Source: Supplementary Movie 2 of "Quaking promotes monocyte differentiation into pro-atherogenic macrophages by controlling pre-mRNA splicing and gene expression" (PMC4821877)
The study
The authors lower QKI levels in monocytes and macrophages, and also study cells from a person with one disrupted QKI gene copy, to test what QKI does in RNA processing and in cell behaviour.

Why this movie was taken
It is one of a pair, the other showing control cells (sh-Cont). Here human THP-1 monocyte-like cells stably carry a short-hairpin RNA against QKI (sh-QKI). A glass coverslip was coated with type I collagen, then perfused with platelet-rich plasma for 10 min and rinsed with buffer for 2 min, to mimic a vessel wall stripped of endothelium. The cells (4 million per ml) were then perfused over it at 1 dyne/cm2 for 5 min in total. Single panel, transmitted light, no fluorescent marker; colour tints carry no stated meaning. Printed scale bar 250 µm. No clock is shown; the frame interval and the exact period filmed are not stated, and many frames in the file are repeats.

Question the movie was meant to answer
How do sh-QKI cells behave at the coated surface under flow, and does their attachment differ from that of control cells?

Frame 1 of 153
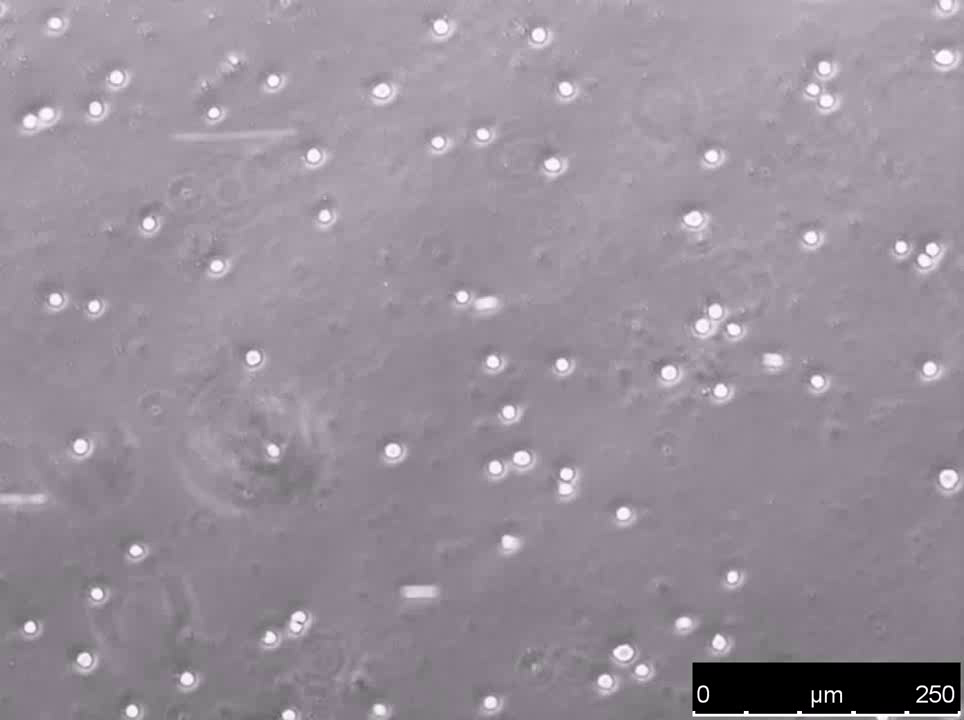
This flow chamber models a vessel wall stripped of endothelium, where exposed collagen captures platelets and the platelets then recruit monocytes. In such systems, activated platelets display P-selectin, which binds PSGL-1 on passing monocytes through fast, short-lived bonds that slow the cell and let it roll. Monocyte integrins, such as Mac-1 and VLA-4, can then hold it firmly against the drag. QKI regulates splicing and levels of many RNAs, so its loss could alter the receptors, signalling or cytoskeleton behind any of these steps. The experiment asks whether sh-QKI cells still attach at 1 dyne/cm2.

Perfusion has already delivered many cells to the surface: several dozen THP-1 cells appear as sharp, round, phase-bright bodies, so they are stationary or moving little during the exposure. They have not visibly spread. A few others are still being carried along, smeared into parallel streaks; the long, faint ones are probably faster cells higher in the stream, and the short, thick ones slower cells near the wall. Some sharp cells sit in pairs or triplets, perhaps on platelet-rich patches or caught by neighbours, though chance could also group them. Platelets are not clearly resolved. One frame cannot separate firm arrest from slow rolling, nor show a difference from control.

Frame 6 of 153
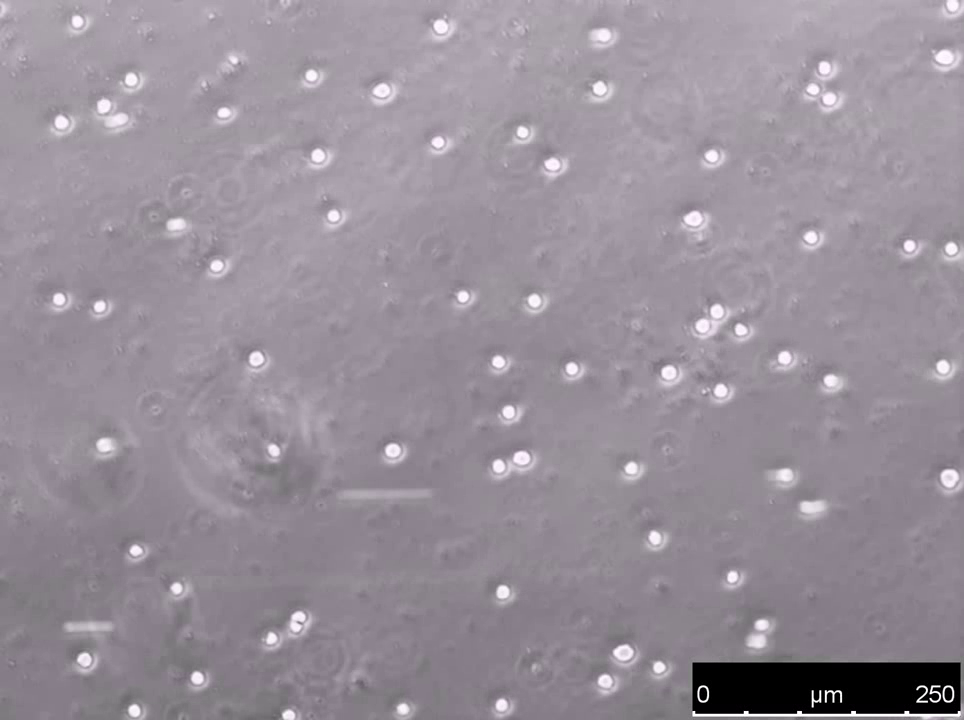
The sh-QKI cells now separate into mobility states, showing that not all the sharp cells are firmly held. Nearly half stay fixed, including several beside the grainy surface patches, while others creep downstream by less than a cell diameter, and about a quarter advance tens of micrometres. Such slow movement beside fast streaks in the same field suggests rolling, with adhesive bonds forming at the front of each cell and breaking at its rear; P-selectin–PSGL-1 is the likely pair, though no receptor is visible.

Movement is also intermittent. A cell that was streaking soon becomes sharp, then barely advances, as expected on capture. Conversely, one round cell in the lower middle of the field smears as it speeds up and then turns sharp again farther downstream, suggesting its few bonds failed and new ones formed. Some neighbours separate, so those pairs were passing encounters rather than stable clusters. QKI-depleted cells can therefore still engage this surface, but without the control their relative efficiency is unknown.

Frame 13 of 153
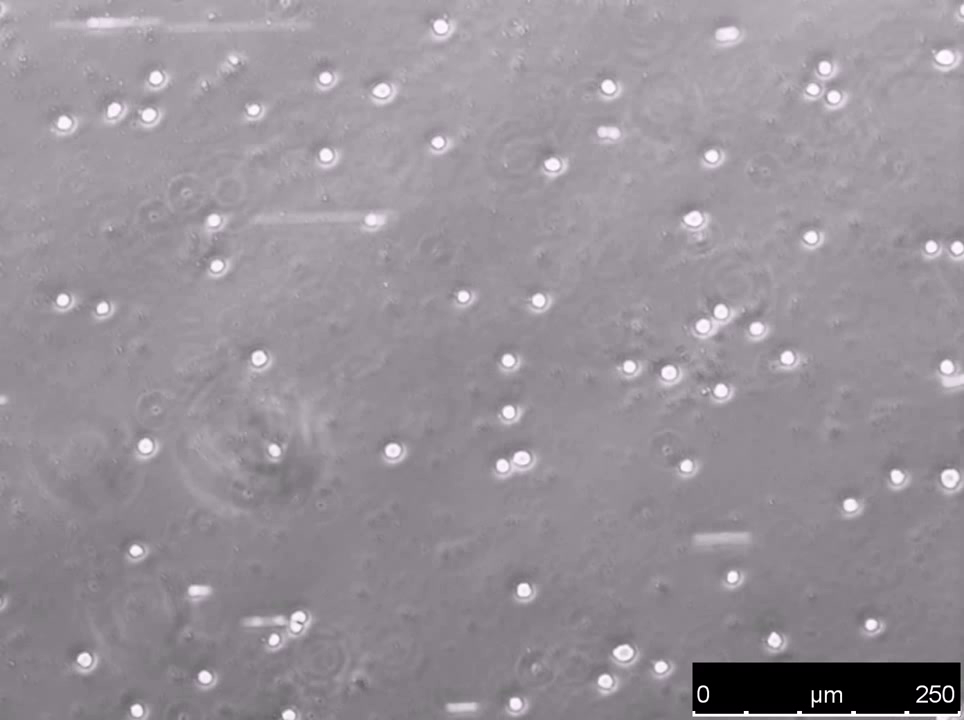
The sh-QKI cells keep making and breaking bonds with the surface, and release is now as clear as capture. A round cell above the scale bar creeps and then appears to become a thick streak in the same flow path, as if its last bonds had given way. Another, in the upper middle of the field, smears and moves downstream. Conversely, two smeared cells in the right half turn sharp farther along, one after roughly 100 µm, so drag and new bonds are finely balanced.

About half of the round cells, some 34 of 70, hold the same position throughout, including three around the grainy patch, where one neighbour drifts away and another approaches. These cells probably have more bonds, or integrins already engaged; patchy ligand or cell-to-cell differences could explain the mixture. They stay round, so arrest has not visibly led to spreading. QKI depletion thus permits stable holding in some cells, but whether it makes slipping more common needs the control.

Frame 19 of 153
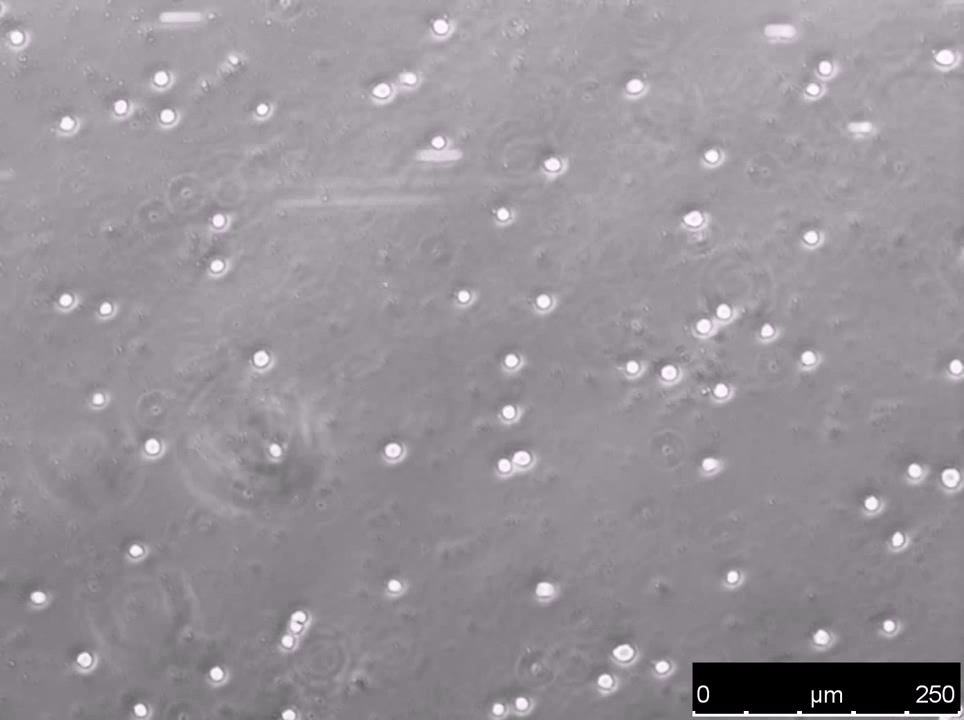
The sh-QKI cells are in stop-and-go rolling, with individual cells recaptured after losing their hold. The cell above the scale bar that had apparently become a thick streak is round again about 130 µm downstream, then slides roughly 35 µm farther. Another streaking cell in the upper middle slows in stages: its smear shortens, then it turns sharp. Creeping can also precede release: a round cell near the upper middle first shifts slightly, then probably becomes the thick streak farther along its path. Such abrupt changes suit rolling on few bonds, where each rupture shifts load onto the rest.

One member leaves the upper-right triplet while two stay, and another cell rolls past a fixed neighbour before appearing beside it. More than half of the round cells, about 37 of 65, still hold position, including three at the grainy patch whose neighbours slip away. Stronger bonding or local ligand could explain this. Losses roughly balance arrivals, so the population turns over without obvious net accumulation; whether QKI loss weakens the transition to arrest still needs the control.

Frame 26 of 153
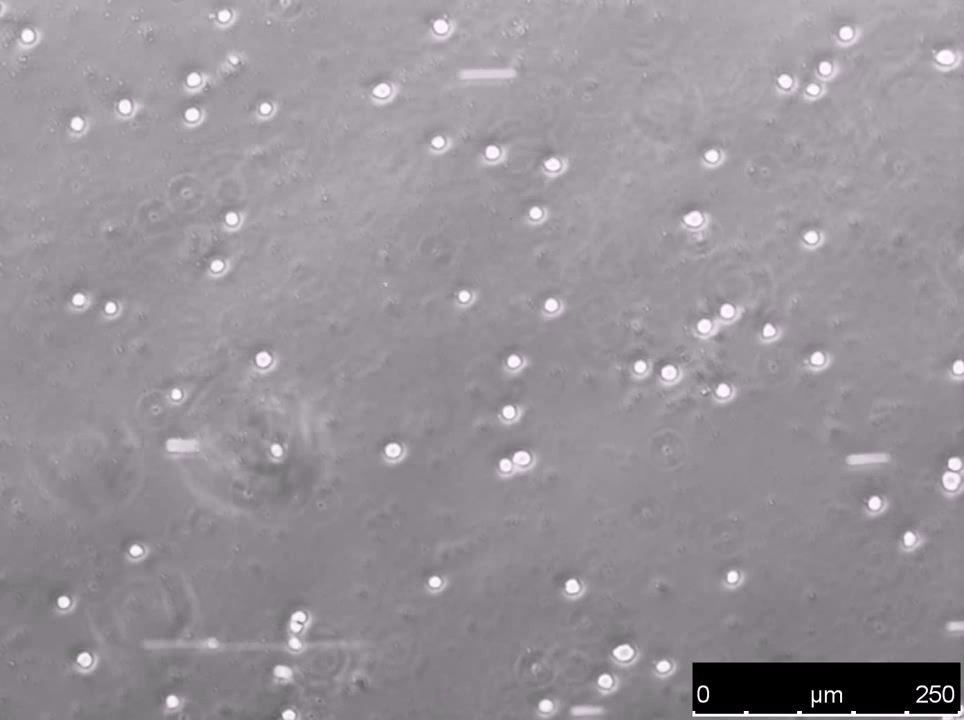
The sh-QKI cells pass between free motion, rolling and holding in both directions. In the upper part of the field, three streaking cells turn round: one barely advances afterwards, while the others keep sliding about 16 and 25 µm, so capture often leads to rolling rather than arrest. Meanwhile, two cells above the scale bar begin to smear and leave their sites. Another, at mid-height on the right, appears to travel about 120 µm, turns sharp, then streaks away, as if the new bonds were too few to resist drag.

A fixed neighbour does not ensure holding: one partner of an upper pair creeps, then probably becomes the streak just downstream, while its companion stays. About half of the round cells, some 35 of 66, remain in place, while many others creep 5–30 µm. All share the same flow, so differences in bond number, integrin activation or local ligand probably separate them. Firm holding persists in a subset, without obvious net accumulation.

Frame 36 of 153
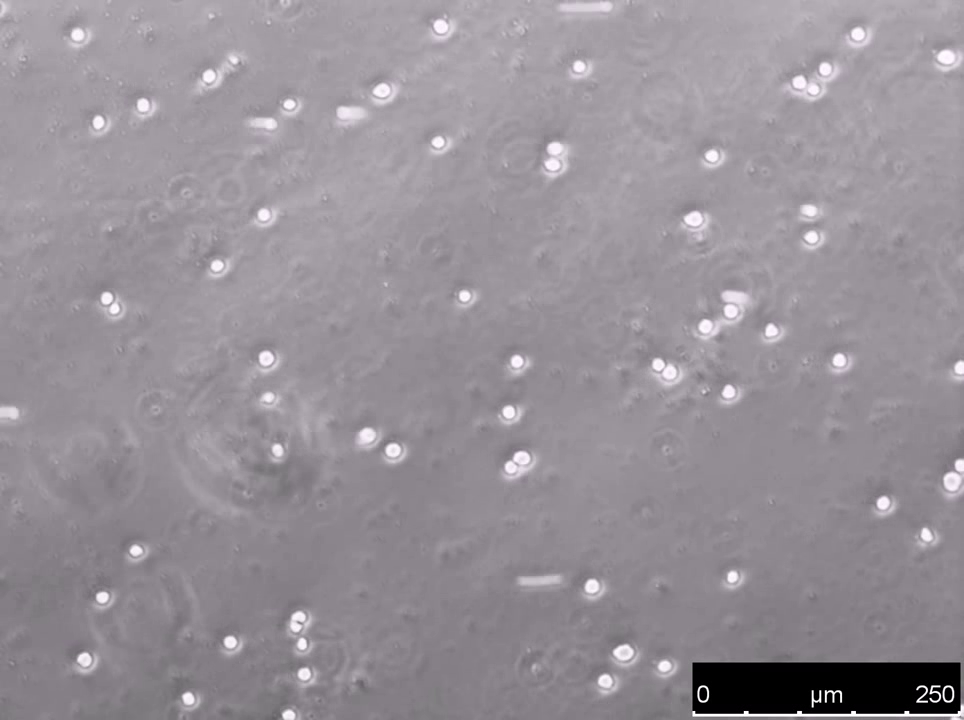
The sh-QKI cells keep trading holds, and their encounters with fixed neighbours now end in different ways. On the left, one cell rolls about 27 µm and slows as it reaches a nearly stationary partner. In the upper middle, another slips loose, smears, then turns sharp against a fixed cell. Others get past: one released cell apparently bends its path around a fixed cell and continues, and another brushes a neighbour at upper left before streaking away. In other leukocytes, attached cells can help capture newcomers through L-selectin–PSGL-1, but simple obstruction or shared platelet ligand could equally explain these pauses.

Capture can also be gradual without close contact: a small cell left of centre advances roughly 55, 25, then 8 µm in successive steps, as if more bonds were sharing the load. Conversely, a lower-middle cell smears, rounds up, then appears to streak off again, so its pause was only transient tethering. About thirty round cells hold position, but round cells in view have slipped from about 70 at the start to about 60, so losses have outpaced captures so far.

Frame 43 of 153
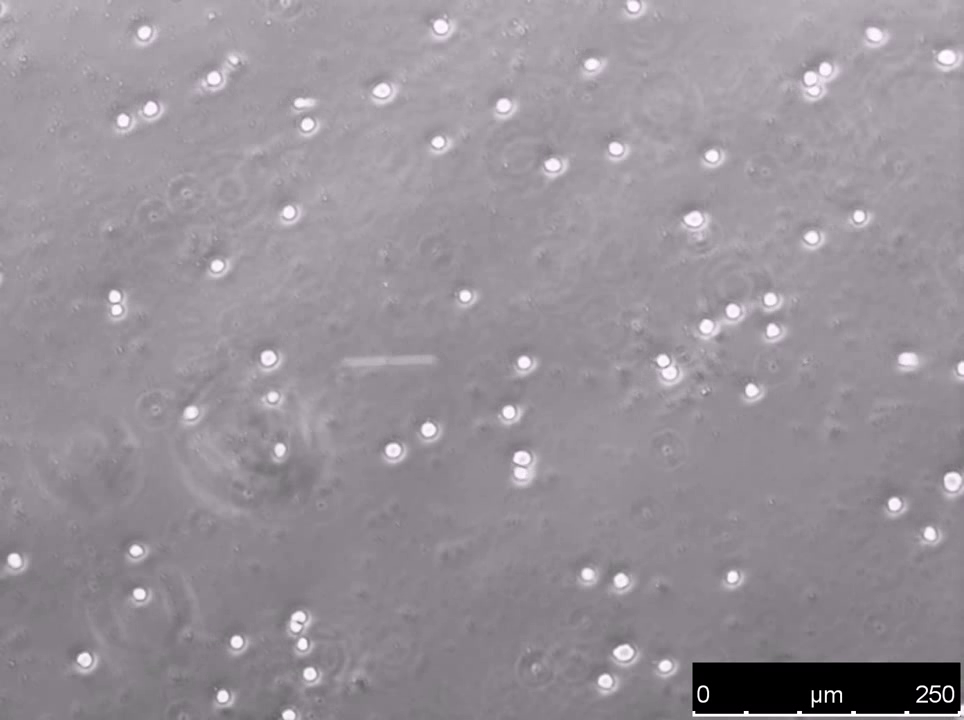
Capture dominates this interval: six smeared sh-QKI cells turn round, and none is visibly swept off again, as if each formed enough bonds to share the drag. Capture does not mean arrest, however. One cell in the upper left barely moves after stopping, whereas another, nearer the upper middle, slides roughly 20 µm farther. On the left, a cell stays smeared for about 90 µm before slowing, so not every stretch of surface catches it.

Contact with a held cell proves a weak anchor. The upper-middle cell that had stopped against a fixed neighbour first shifts around it, then travels to about 55 µm from its starting place; another, left of centre, smears past its fixed partner and turns round just beyond. Both partners stay, which favours passing obstruction or brief tethering over lasting cell–cell adhesion.

About half of the round cells, some 32 of 60, still hold and remain round. The swing toward rolling mostly reflects cells changing state, so it is not clear evidence of accumulation.

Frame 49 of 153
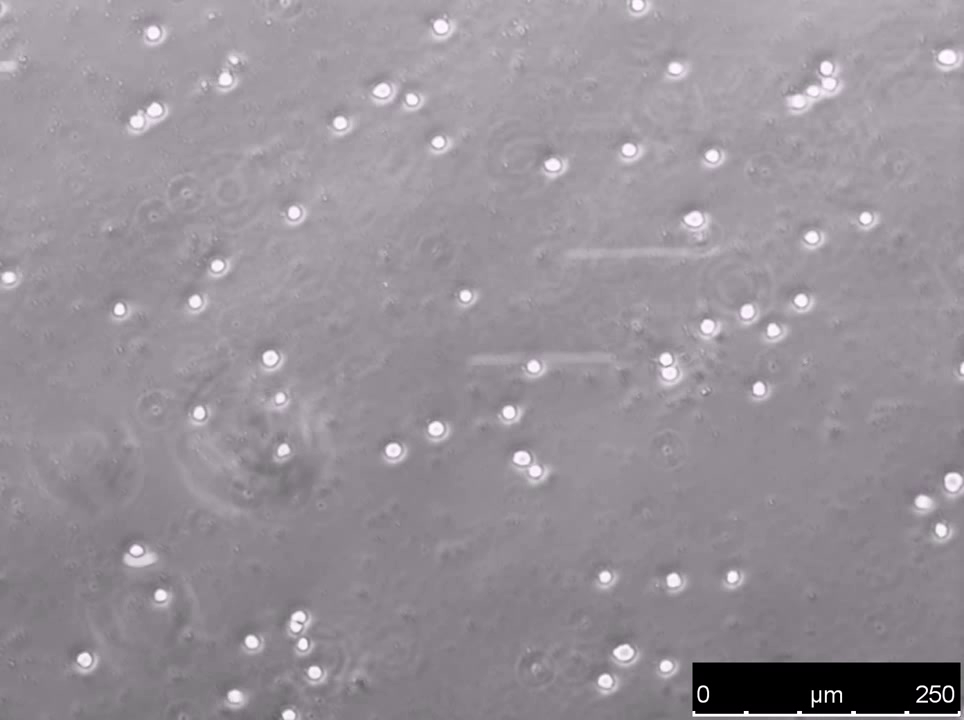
After the run of captures, sh-QKI cells are again released often, and some regain a hold downstream. Two apparently round up after losing their grip in the upper middle: one about 80 µm on, the other roughly 275 µm on, slowing where it meets the upper-right triplet. Another leaves a vertical pair on the left, travels about 60 µm, then slides only some 10 µm farther, as if new bonds were sharing the load. Two cells near the right edge are carried out of view.

Held neighbours still offer only brief pauses. In the upper middle, a cell meets a fixed neighbour, edges around it and continues; at lower left, a released cell apparently smears around another. Neither held cell is dislodged, strengthening the case for obstruction or fleeting tethers over lasting cell–cell adhesion. Even the triplet rearranges, with one member sliding past the others.

At least two dozen cells remain in place, unspread, so the stable subset withstands drag that still moves its neighbours; what sets it apart remains unresolved.

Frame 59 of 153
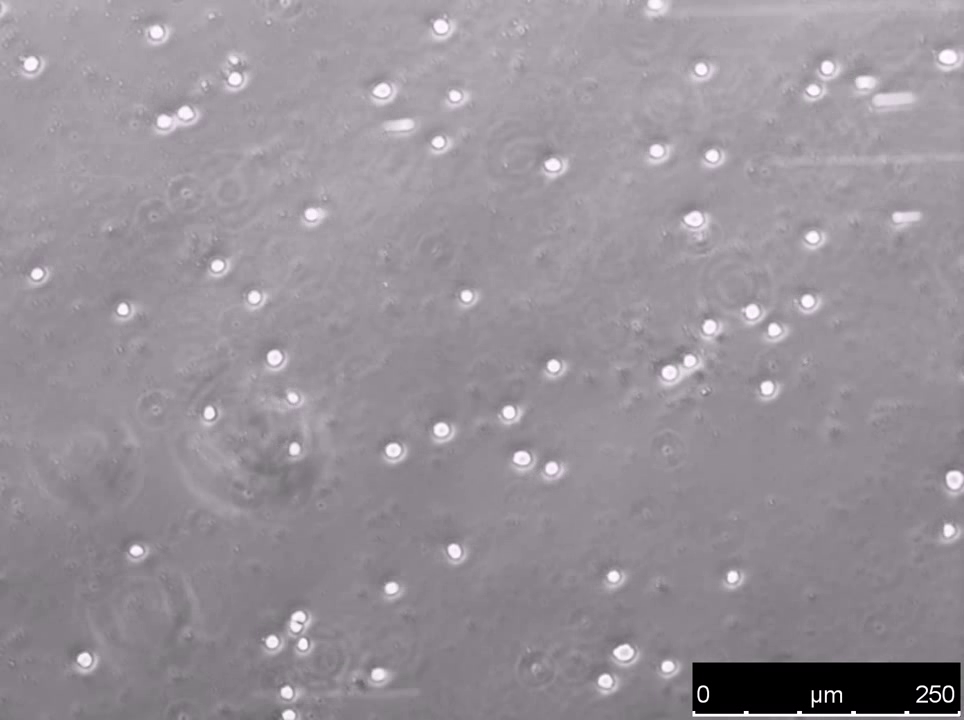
The sh-QKI cells show both outcomes of lost grip: recapture well downstream, or loss into the stream. At lower left, the cell that had smeared around a held neighbour apparently streaks about 300 µm, then rounds up and barely advances. Another below it covers roughly 220 µm before turning sharp. By contrast, one of the lower-middle row probably becomes a streak and is not held again in view. Release can follow creep: two cells, one in the upper middle and one at right, slide 15–20 µm before smearing, as if load had shifted onto too few remaining bonds.

The upper-right cluster also loses its grip: two members, probably including the recent arrival, slip past and smear away while two stay, so contact there gave only a delay. One upper-left pair instead rolls about 27 µm together; cell–cell adhesion or merely matched speeds could explain this. At least two dozen round cells barely move, and there is still no clear net accumulation.

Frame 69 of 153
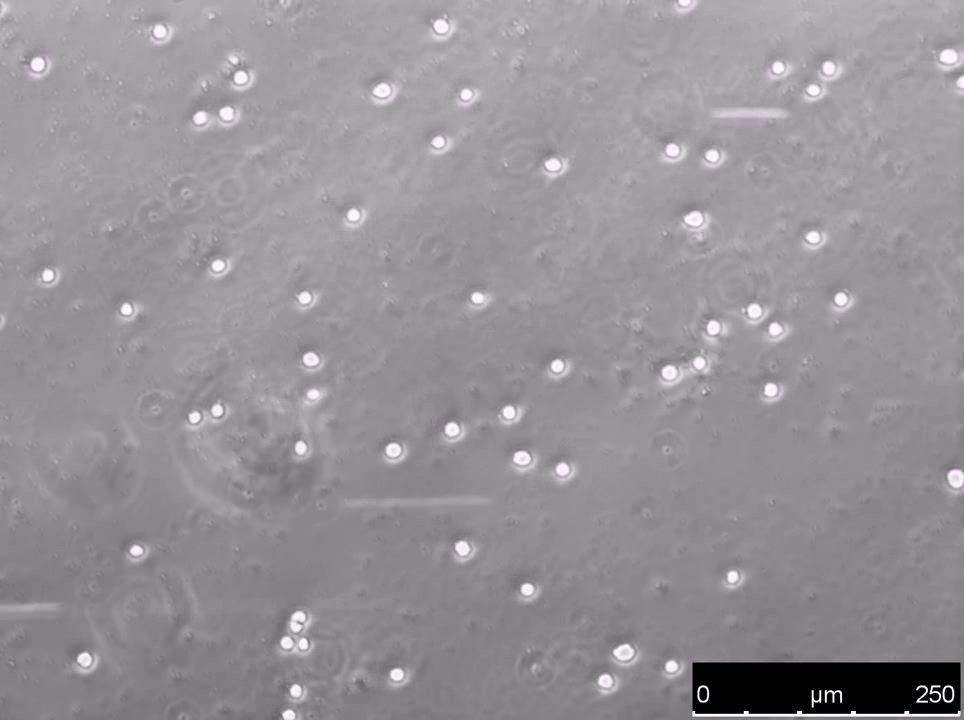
Slowing now runs from free motion through rolling to near-arrest, as if the sh-QKI cells gather bonds step by step. The lower-middle cell beside the held row advances about 100, 23, then 6 µm in successive steps, and a cell left of the upper middle about 24, 9, then 6 µm. Two others farther down roll about 35–45 µm without settling. At upper right, a released cell jumps roughly 60 µm, then merely creeps while still about 35 µm short of the held pair, so contact was not needed.

Other holds fail: the streaking upper-middle cell turns round, slides, then probably streaks off again; a lower-right cell nears a held neighbour and is lost, leaving that neighbour in place. Conversely, a newcomer on the left stops just upstream of a held cell, where shared ligand or neighbour-assisted capture could help.

The upper-left pair rolls on, but a gap opens between its members, favouring matched speeds over firm cell–cell adhesion. Nearly thirty cells stay put and round.

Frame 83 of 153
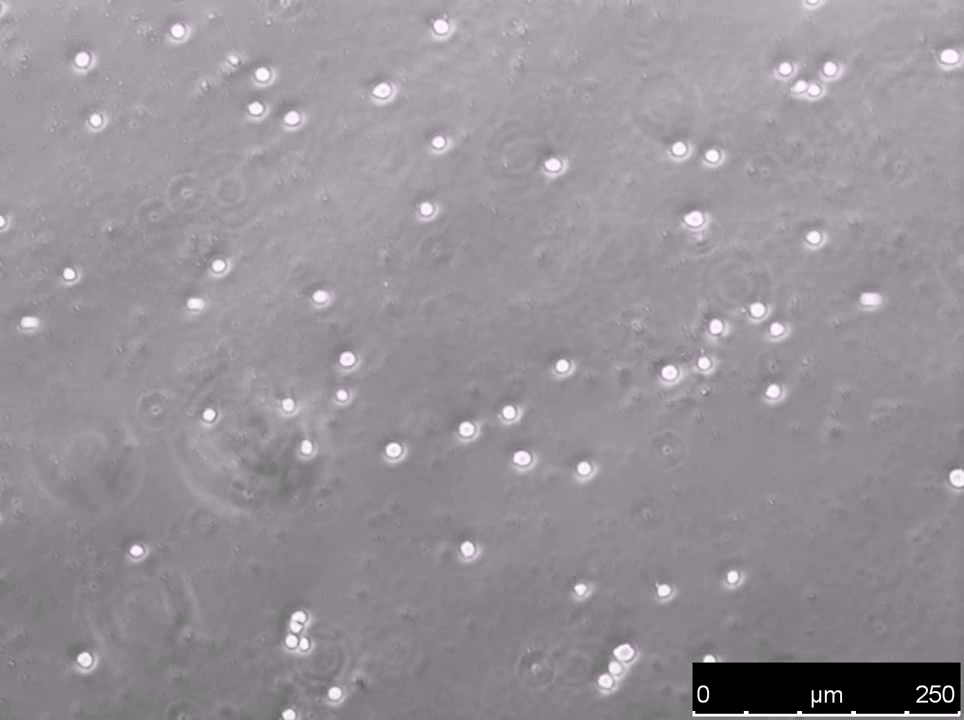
The sh-QKI cells keep trading bonds, and contact alone still does not bind them to each other. In the rolling upper-left pair, the rear cell closes the gap, touches its partner, appears to slip past and ends about 34 µm ahead, so the two were probably rolling independently. On the left, the newcomer that had stopped just upstream of a held cell loses its partner: the formerly held cell rolls roughly 65 µm and the newcomer only 13 µm.

Held cells can still slow others. Near the scale bar, a creeping cell's neighbour probably streaks in from about 200 µm upstream, then slows to some 8 µm per step as it lodges between a stationary pair; obstruction, tethering or local ligand could each explain this. A newcomer in the lower-middle row slows from about 22 to 6 µm where the cell ahead had briefly slowed before rolling on, perhaps a ligand-rich spot.

Another cell rolls, smears and is probably lost. Nearly thirty round cells barely move, and net accumulation remains unclear.

